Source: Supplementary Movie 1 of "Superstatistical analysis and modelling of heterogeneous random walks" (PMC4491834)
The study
The authors track single tumour cells migrating in different environments (3D collagen gels, plastic dishes with or without fibronectin, narrow channels) and develop a statistical method to describe how each cell's persistence and activity vary over time.

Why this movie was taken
It is an example of the 3D condition. An MDA-MB-231 human breast carcinoma cell, mixed into the collagen before it set (2.4 mg/ml in the methods), is filmed in phase contrast. There is no fluorescent marker; it is a single grey-scale panel. The microscope automatically follows the tracked cell and refocuses on it, so this cell stays near the centre and its travel has to be judged from the shifting background; other objects may enter or leave the view. Clock at upper left in h:min, from 00:00 to 16:39; the caption instead says 7 h, and this mismatch is unexplained. The paper gives 2.5 min between recorded positions in 3D; the movie's frame interval is not stated, and many frames are repeats. Scale bar 20 µm.

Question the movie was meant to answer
How do the shape and the position of a tumour cell inside a collagen gel behave over several hours?

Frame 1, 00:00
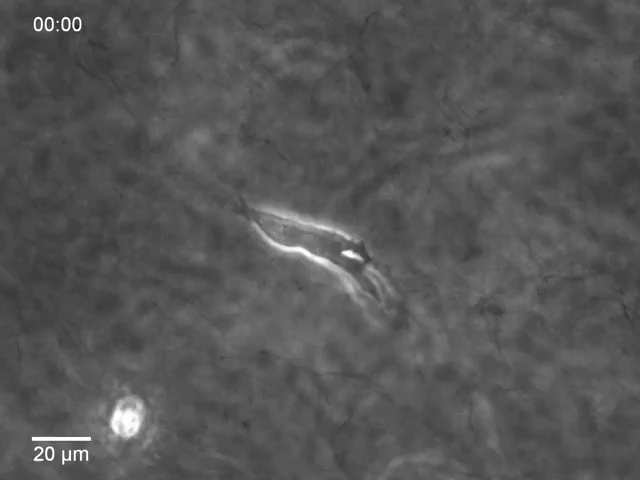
This breast carcinoma cell sits inside a mesh of collagen I fibrils, which serves as both foothold and obstacle. In other work, MDA-MB-231 cells move through such gels in a mesenchymal way: actin polymerisation pushes a protrusion between fibrils, integrins grip the collagen, and actomyosin contraction pulls on the matrix and draws up the rear. The nucleus, the stiffest large part, must squeeze through pores or wait for proteases such as MT1-MMP to widen them. Because these steps succeed unevenly, a cell should alternate between persistent runs and stalls, and that variation in persistence and activity is what the tracking is meant to capture.

At the start the cell is already polarised along one axis, a spindle roughly 70 µm long and 10–15 µm across. One end tapers to a point, while the other splits into thin branches, probably protrusions gripping separate fibrils. A still frame cannot tell which end leads, nor whether the branched end is advancing or retracting. The body is evenly grey with no clear nuclear outline, and the small bright spot near the branched end could be a vacuole or a thick fold. A compact, highly refractile body about 60–80 µm away is probably a rounded cell, either dead, dividing or poorly attached.

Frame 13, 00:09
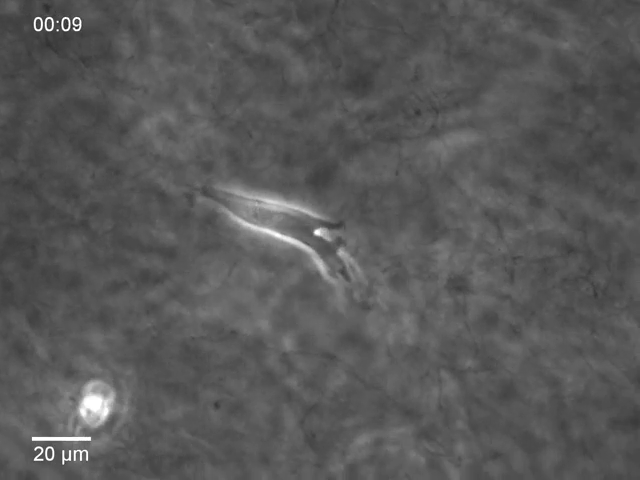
The cell is extending its tapered end while its branched end holds, so it is stretching more than travelling. Measured against the surrounding fibres and specks, the tapered tip advances about 5–6 µm in 9 minutes. The branch tips stay almost in place, and the spindle lengthens by a few micrometres. The body just behind the advancing tip loses its bulge and becomes slimmer. Most of the cell's apparent displacement is shared with the gel, so it is not migration.

Actin polymerisation is probably driving the tip along a gap between fibrils, while adhesions hold the branches at the other end. Lengthening without rear retraction fits the protrusion phase of a mesenchymal step and hints that the tapered end leads, though a brief probe could look the same. The bright spot, earlier read as a possible vacuole or fold, now opens onto the cell margin and is better explained as a cleft between two branches. The rounded neighbour stays put in the gel.

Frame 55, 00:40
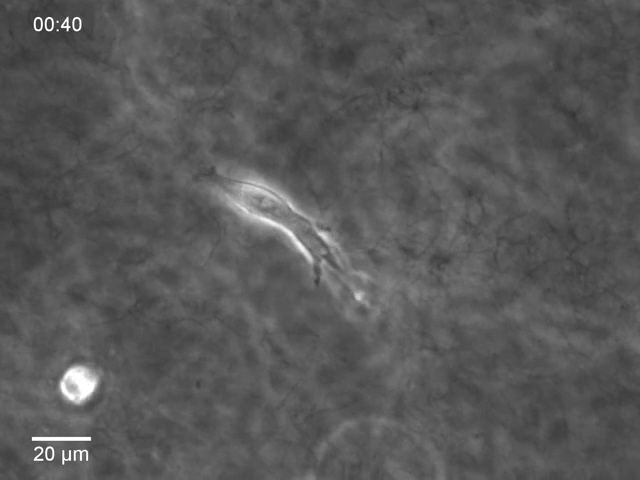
The cell now makes a net move toward its branched end, so my earlier hint that the tapered end leads looks wrong. Measured against fixed specks in the gel, the tapered tip probes a few micrometres further until about 00:19. It then pulls back quickly, leaving that end blunt by 00:28, and only a thin point re-forms. The branched end meanwhile creeps forward and finishes roughly 10 µm ahead of its 00:09 position, with the tapered end displaced by about the same distance.

Forward grip plus a quick rear release is what a mesenchymal step should produce: probably actin growth and integrin adhesion in front, with actomyosin contraction freeing the tail. The cell also resolves its competing protrusions. The side branch shortens to a stub and is absorbed, closing the cleft, while a small prong appears on the opposite flank. An oval outline in the rear half, likely the nucleus, has become visible, though refocusing may help reveal it.

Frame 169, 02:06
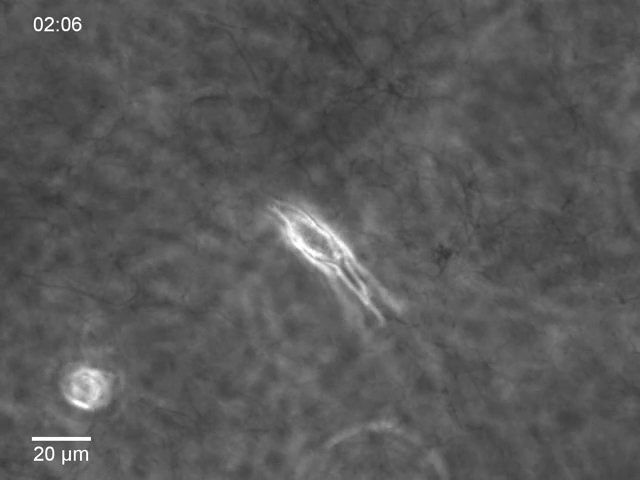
The cell first draws its rear up toward a front that hardly moves, then pauses and resumes protruding. Relative to gel landmarks, the rear moves forward about 20 µm, nearly all before 01:09, while the front branches gain much less. The cell therefore shortens from about 70 to 55 µm, and its body becomes thicker and rougher. This fits actomyosin contraction against forward adhesions, with rear adhesions releasing. The contraction itself is unlabelled, so that remains an inference.

From 01:09 to about 01:36 the cell makes little net progress. A large oval, probably the nucleus, has moved forward with the rear and sits behind the fork by 01:36. Possibly narrow collagen pores hold it there, but weak traction would also explain the stall. By 02:06 the body is smoother and at least two straight, slender branches run ahead in parallel, slightly extended. The cell thus keeps its direction without resolving its fork, so my earlier statement that it had settled its competing protrusions was premature.

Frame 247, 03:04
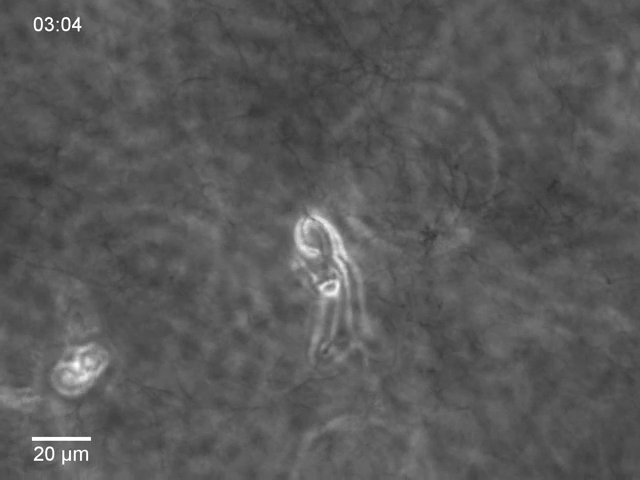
The cell briefly loses its polarity, then restores it along a new heading. By 02:15 the front branches have shortened about 10 µm relative to the gel while a thin tail reaches a similar distance backward. By 02:25 that tail is withdrawn and the front is regrowing. This brief reversal suggests front and rear still compete for actin growth, perhaps because front adhesions slipped.

The cell then rounds its rear body into a compact oval, probably holding the nucleus, while several slender branches grow ahead, turned roughly 35–40° from the old axis. Their tips end about 20 µm beyond their 02:06 position. From 02:55 the oval opens and narrows toward the branches, as if the nucleus-bearing body is being drawn around the bend; the bright loop on its inner side may be a fold or bleb. The rear has also gained about 20 µm, so the cell really travels.

The neighbour, earlier possibly dead, puts out a bulge and elongates with a two-lobed interior, so it is probably alive; division is unproven.

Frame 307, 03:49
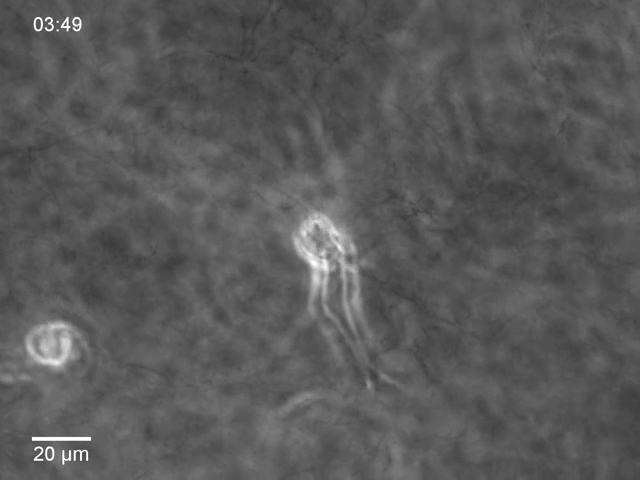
The cell fills its broad body forward first, then draws up its rear in another step along its new heading. Until about 03:27 the rear end hardly moves: cytoplasm replaces the bright inner loop, which becomes the front margin of an elongated, two-part body reaching past the bend, so a bleb or fold that filled in is more likely than a lasting structure. Only from about 03:38 does this bulk shorten into a compact, granular oval, probably holding the nucleus, as the rear moves up.

The branches meanwhile compete. Near 03:19 a concave edge spans their tips, suggesting tension between two anchored points; then one branch outgrows the other, and by 03:49 the longest ones converge on a leading tip with a small side fork. Relative to gel landmarks, the tip gains about 20 µm and the rear about 10 µm, the rear's share all after 03:27. Protrusion thus precedes translocation of the body, probably by actomyosin pulling against front adhesions.

The neighbour keeps reshaping its lobes but stays put and ends round and undivided, weakening the division reading. Its blebbing-like activity could belong to a living or a dying cell.

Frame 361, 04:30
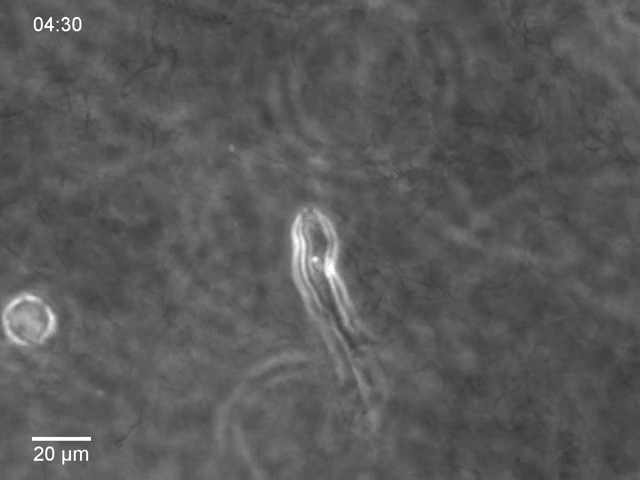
The cell feeds its rounded rear bulk forward into the shaft, turning a ball-and-stalk shape into a smoother spindle. The granular oval shrinks to a small round knob by 04:03–04:09 and merges into the body by 04:16, while the region just ahead swells and then narrows at a bend. Probably cytoplasm, and perhaps the nucleus, is squeezed forward by rear actomyosin contraction, though no nuclear outline confirms this. The paired lines now appear as margins of one continuous body, so my earlier count of several slender parallel branches was probably too high.

The front extends first, by about 5 µm before 04:03. The rear gains roughly 8–10 µm relative to the neighbour, mostly after 04:09, so protrusion again precedes rear advance. The side fork regrows clearly at 04:22 and is faint by 04:30, suggesting continued probing, although focus blurs the tips.

The neighbour becomes smooth and round and stops reshaping; quiescence, mitotic rounding and death all remain possible.

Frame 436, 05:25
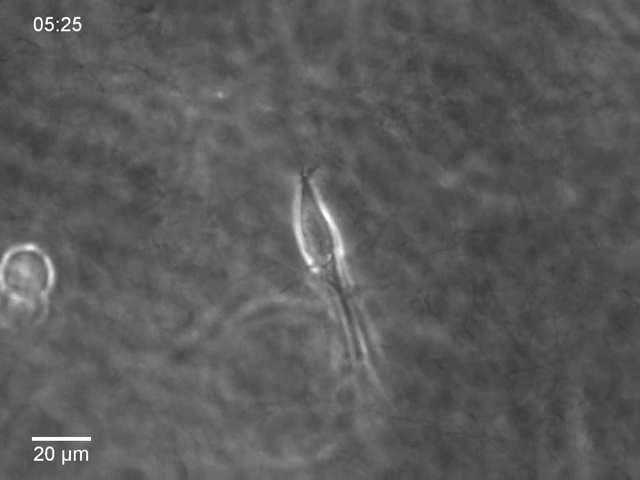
The cell stretches, mostly by extending its front, while its rear keeps gripping and probing, so it makes only a modest net step. Relative to gel landmarks, the front reaches about 20 µm ahead by 05:07, then pulls back several micrometres as thin branches splay out again, so its fork persists.

Meanwhile the rear slips backward about 5 µm by 04:48. At 04:58 it sends out a thin lateral process of about 14 µm, which is gone by 05:07. The rear end is blunt and some 8 µm forward at 05:16, then tapers back into a short forked point by 05:25. Renewed actin-driven protrusion probably competes with the front here, though retraction fibres or tensed collagen fibrils could look similar.

The swollen body ends as a spindle-shaped bulge with a sharp neck into the front stalk, suggesting the nucleus-bearing part meets a narrow pore, though contraction alone could shape it.

The neighbour buds a lobe by 05:16 that looks smaller by 05:25: it is blebbing again, so its quiet round phase was only temporary.

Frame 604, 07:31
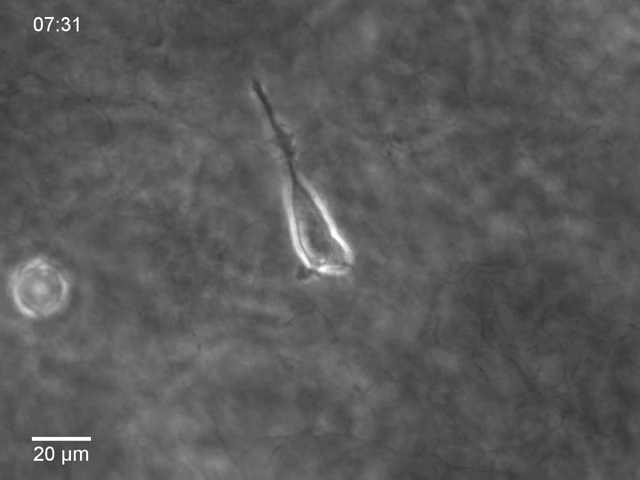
The cell reverses its polarity: it abandons the old front, turns its former rear into the main protrusion and starts back along the line by which it came. Relative to the gel, the old rear first moves forward about 8 µm while the front still holds at 06:09. The front stalk then withdraws roughly 35 µm by 06:28, and a short process left at that end is gone by 06:49, leaving it rounded. A faint line along its former path could be an emptied collagen track or a retraction fibre.

The broad body follows by about 15 µm, mostly between 06:28 and 06:52, so this is already a backward step as well as repolarisation. From 06:28 to 07:31 the opposite tip extends about 50 µm, ending as a long, thin process with side spurs. A lateral process at the rounded end, present at 07:12, has disappeared by 07:31. Probably the front adhesions failed, contraction pulled the stalk in, and actin growth shifted to the other pole. The new protrusion lies over ground the cell has just crossed, where opened or aligned collagen could guide it, although the gel structure is not resolved. It strengthens the idea that the two ends compete.

The neighbour loses its lobe by 05:46 and stays round and undivided.

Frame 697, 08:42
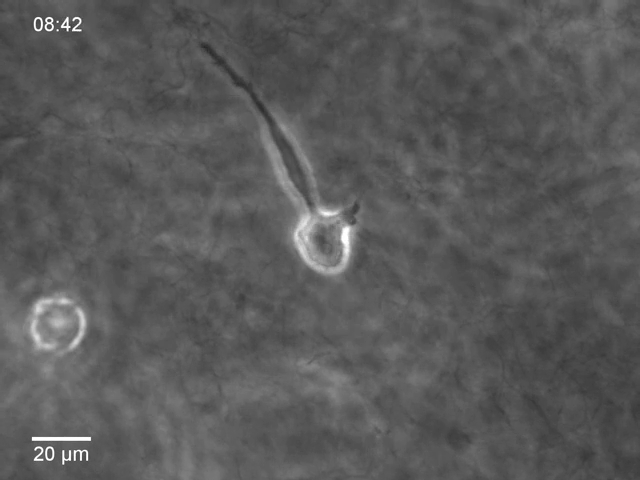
The cell now commits to its new polarity and travels that way, with its body retracing its own outbound path. Relative to the gel, the leading tip gains about 17 µm by 07:54, falls back several micrometres by 08:07, then advances again to finish roughly 35 µm ahead. It forks at 08:30, but by 08:42 only one arm is evident, bending the front away from its old axis, so the cell probably steers by keeping one of two competing protrusions.

The old pole still competes: by 07:54 it extends a two-pronged process of about 12 µm, which is gone by 08:07. Only then does the rear move clearly toward the new front, by about 14 µm overall, as the body compacts from a spindle into a rounded knob with a sharp neck and the stalk ahead thickens. Rear contraction is probably pushing cytoplasm forward while the nucleus lags at a narrow pore, though no nuclear outline confirms this. Because the returning body stays within about 3 µm of its outward line, the cell may be using a channel that it opened or collagen that it aligned earlier. A small side process near the neck at 08:42 suggests protrusive activity persists off the main axis.

The neighbour remains round and undivided.

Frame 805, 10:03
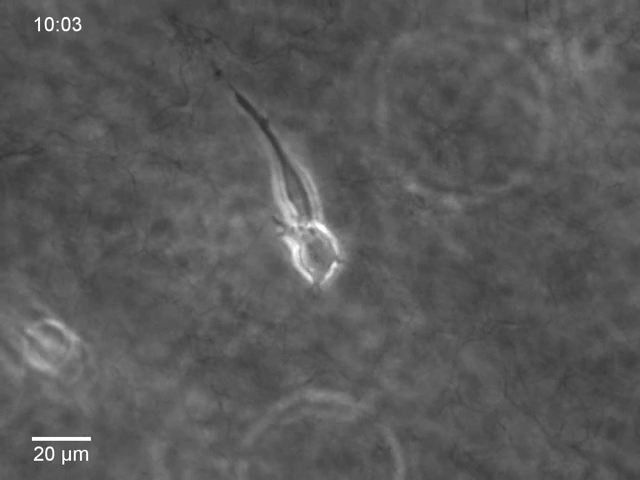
The cell stalls: its body stays almost in place relative to the gel while both ends keep probing, so my statement that it had committed to its new polarity was premature. The front process lengthens slightly by 08:55, then withdraws. Near 09:22 and 09:36 it carries small side spurs, and between those times it regrows by over 10 µm. It then retracts to finish roughly 15 µm short of its 08:42 position, so actin growth there probably keeps failing to become lasting traction.

The rounded rear meanwhile becomes more active. Its old side process is gone by 08:55, a pointed rear tip forms by 09:22 and shrinks, and by 10:03 short projections emerge at the neck, flank and rear, making the knob angular. This loss of a single dominant front could precede another repolarisation. The persistent neck still fits a nucleus held at a narrow pore, but local contraction remains possible.

The neighbour's late distortion coincides with defocus, so a real shape change is uncertain.

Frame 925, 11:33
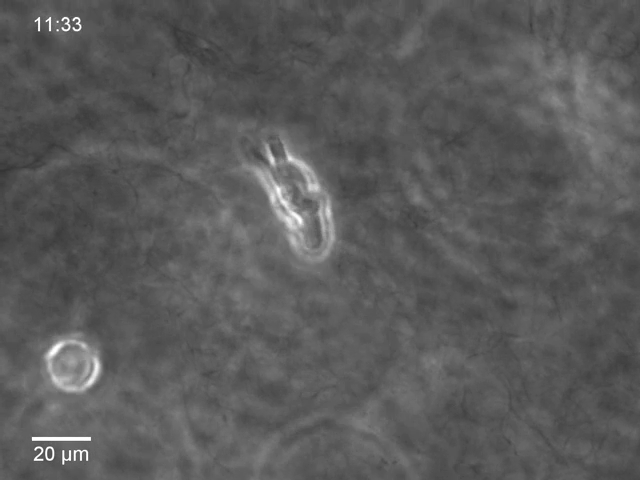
The cell ends its stall by contracting along its axis and carrying its body into the front stalk. Until about 11:03 the front process still fails to secure lasting ground: it grows by roughly 10 µm at 10:18, shortens by 10:31, then partly regrows. Short rear and flank projections also come and go, including a pointed side process at 11:16 that is gone by 11:33, and none becomes a new front, which weakens my suggestion of another repolarisation.

Between 11:03 and 11:33 the stalk shortens strongly, leaving two stubby prongs, while the rear moves about 12–17 µm forward, mostly after 11:16. The cell ends near 45 µm long, down from about 75 µm at 10:03. The ball-and-neck shape becomes a thick, granular body with a slight waist. Probably actomyosin contraction finally squeezed cytoplasm, and perhaps the nucleus, past the constriction, but no nuclear outline proves this.

The neighbour is round again in sharp focus, so its earlier distortion was probably optical.

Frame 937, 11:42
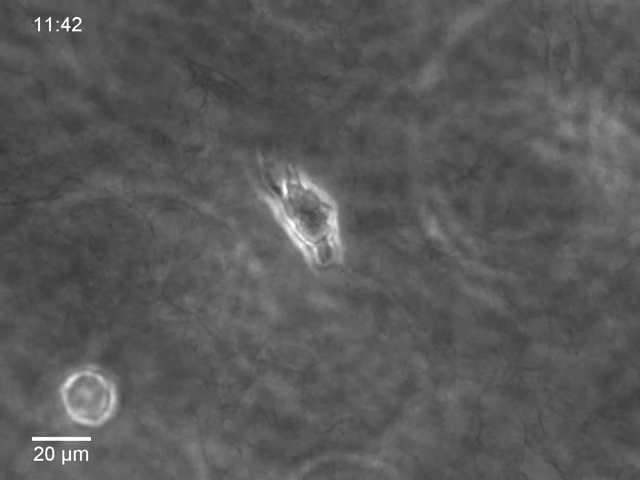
The cell continues its step, emptying its rear into the forward body while the front holds its ground. Measured against the neighbour and nearby fibrils, the rear moves forward about 5 µm by 11:37 and about 8 µm by 11:42. One front prong keeps its tip in place and looks shorter mainly because the body fills in behind it; the other thins and extends about 5 µm. Total length therefore stays near 45 µm, so the axial shortening has given way to actual translocation.

The rounded rear narrows to a tail by 11:39 and a short, blunt stub by 11:42, while a broad granular oval, possibly containing the nucleus, collects ahead of it. This supports the idea that rear contraction is driving bulky contents past the former waist, although refocusing also alters internal contrast. The straight flank between front and rear may be tensed between adhesions or aligned with collagen.

The neighbour remains round and undivided.

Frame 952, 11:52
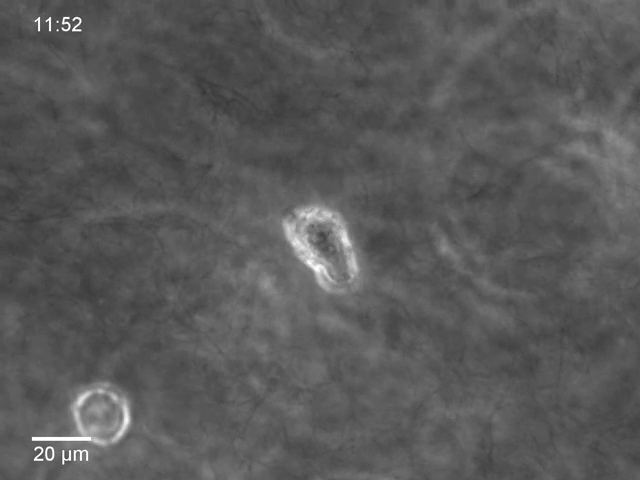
The cell gives up its front and pulls itself into a compact, pear-shaped body, so the step forward stops. Measured against the neighbour and nearby gel streaks, the two front prongs are still extended at 11:43, shorten through 11:46–11:48 and are essentially gone by 11:51, drawing that end back by roughly 12–15 µm. The rear holds, or slips back by a micrometre or two. The cell shortens from about 45 to 33 µm, this time by losing its front.

Probably the front adhesions let go while cortical actomyosin stayed contracted; refocusing may hide thin remnants, but the blunt, smoothly rounded margin argues for real withdrawal. The rear stub also widens, and by 11:48 granular contents run into it without the earlier boundary. My earlier statement that the rear was emptying into a forward step therefore describes only a brief phase. The rounding could precede repolarisation or, less certainly, mitosis; no chromosomes or cleavage furrow are visible.

The neighbour remains round and undivided.

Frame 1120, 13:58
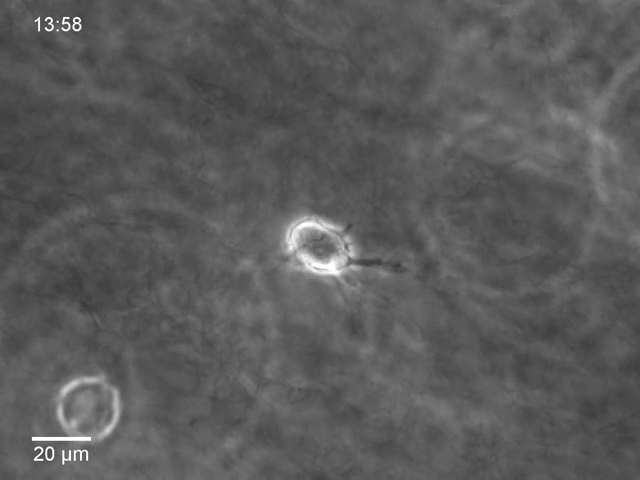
The cell has divided, so the withdrawal at 11:52, which I read as a migration stall, now looks more like the onset of mitotic rounding. By 12:13 it is a smooth oval without protrusions, and through 12:55 it becomes rounder, to about 24 by 21 µm, while staying put. In other cells, mitotic rounding combines adhesion loss, cortical actomyosin tension and osmotic pressure, giving the spindle room; here chromosomes and spindle are not resolved.

The cell lengthens at about 13:03 with small blebs at both poles, as in anaphase, and by 13:08 a furrow pinches it across its long axis into two rough-surfaced lobes. The division line lies within roughly 10° of the oval's long axis and close to the old migration axis, matching other MDA-MB-231 cells in collagen, whose elongation predicts the division axis (PMC4872764). By 13:21 the lobes are smoother but still touching. One daughter puts out a short spike, clear by 13:34, the other follows at 13:37–13:39, and by 13:48 several processes splay from the pair, so both resume adhesion and probing.

Between 13:50 and 13:55 one lobe flattens onto the other and its process withdraws, leaving one compact body with a dark process of about 18 µm at 13:58. The two daughters are therefore probably stacked, though furrow regression cannot be excluded. The neighbour remains round and undivided.

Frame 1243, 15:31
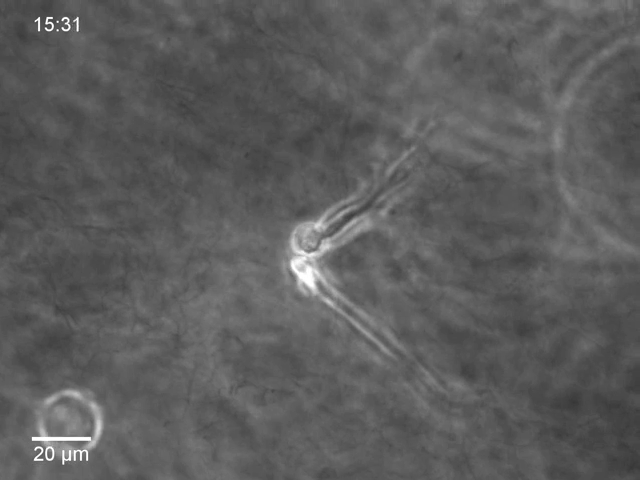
The division has produced two daughters, each polarising along its own path. By 15:31 two bodies, a round knob and a brighter, narrower one, touch at a cleft, and each carries a separate process of roughly 55–65 µm. This makes furrow regression, which I left open at 13:58, unlikely: the second daughter was probably stacked above or below the first.

The daughters first respread in several directions: by 14:15 they send out a fan of processes and shorter ones on the opposite side. Between 14:15 and 14:43 one slender process grows from about 23 to 50 µm. The opposite-side and central processes have largely gone by 15:00, leaving two arms some 80° apart, which later thicken.

Probably the arms that grip collagen survive, and their diverging tension bends and then splits the overlapping bodies; a remaining intercellular bridge cannot be resolved. The joined end stays almost fixed relative to the still-round neighbour, so this is polarisation and separation, with little net travel yet.

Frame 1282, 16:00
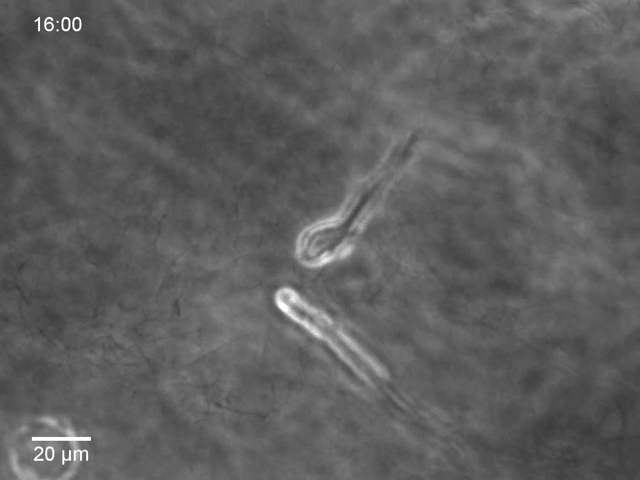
The daughters part and each moves away along its own arm, so the separation begun at 15:31 becomes visible as a gap. They still abut at 15:40. By 15:46 the first daughter's rear knob has shrunk to a narrow tail pointing at its sister, while an oval, probably containing the nucleus, fills the body ahead. That tail is withdrawn by 15:55, leaving a rounded rear and, by 16:00, a gap of roughly 7–9 µm. No intercellular bridge is seen across it, though a fine one could escape phase contrast.

Most of the parting comes from the first daughter, whose rear gains about 10 µm relative to gel and neighbour, against about 4 µm for its sister. The sister's bulky, bright end instead thins into a straight sleeve, as if its contents spread forward into the arm. Both changes fit rear contraction against adhesions along the arms, with collagen probably guiding the straight shape. Tip advance is uncertain because focus shifts. The neighbour stays round.

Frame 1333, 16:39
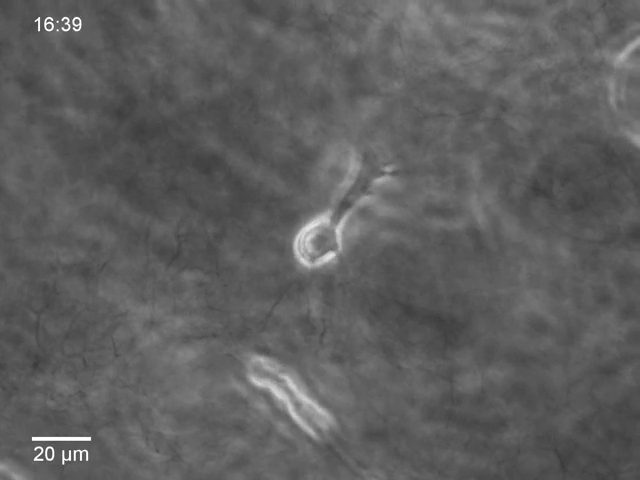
Both daughters now migrate apart, each following its own arm, and the gap between them grows from about 8 to 35 µm. Relative to the gel, the first daughter's rear advances about 25 µm but its tip only about 10 µm, so the cell shortens from about 58 to 44 µm. Its sister's rear gains about 14 µm and its visible body front perhaps 5 µm, although its tip is too faint to follow. Rear retraction therefore outpaces protrusion in both, probably through actomyosin pulling against adhesions along the arms.

The first daughter loses its rear knob and is a slender spindle by 16:18. It then gathers into an oval and, by 16:39, a round knob with a sharp neck, while its front splays into a fork. This repeats the parent's shapes, probably with the nucleus-bearing part lagging at a constriction. A fine line exposed behind it is probably a collagen fibril, but a retraction fibre or bridge remnant remains possible.

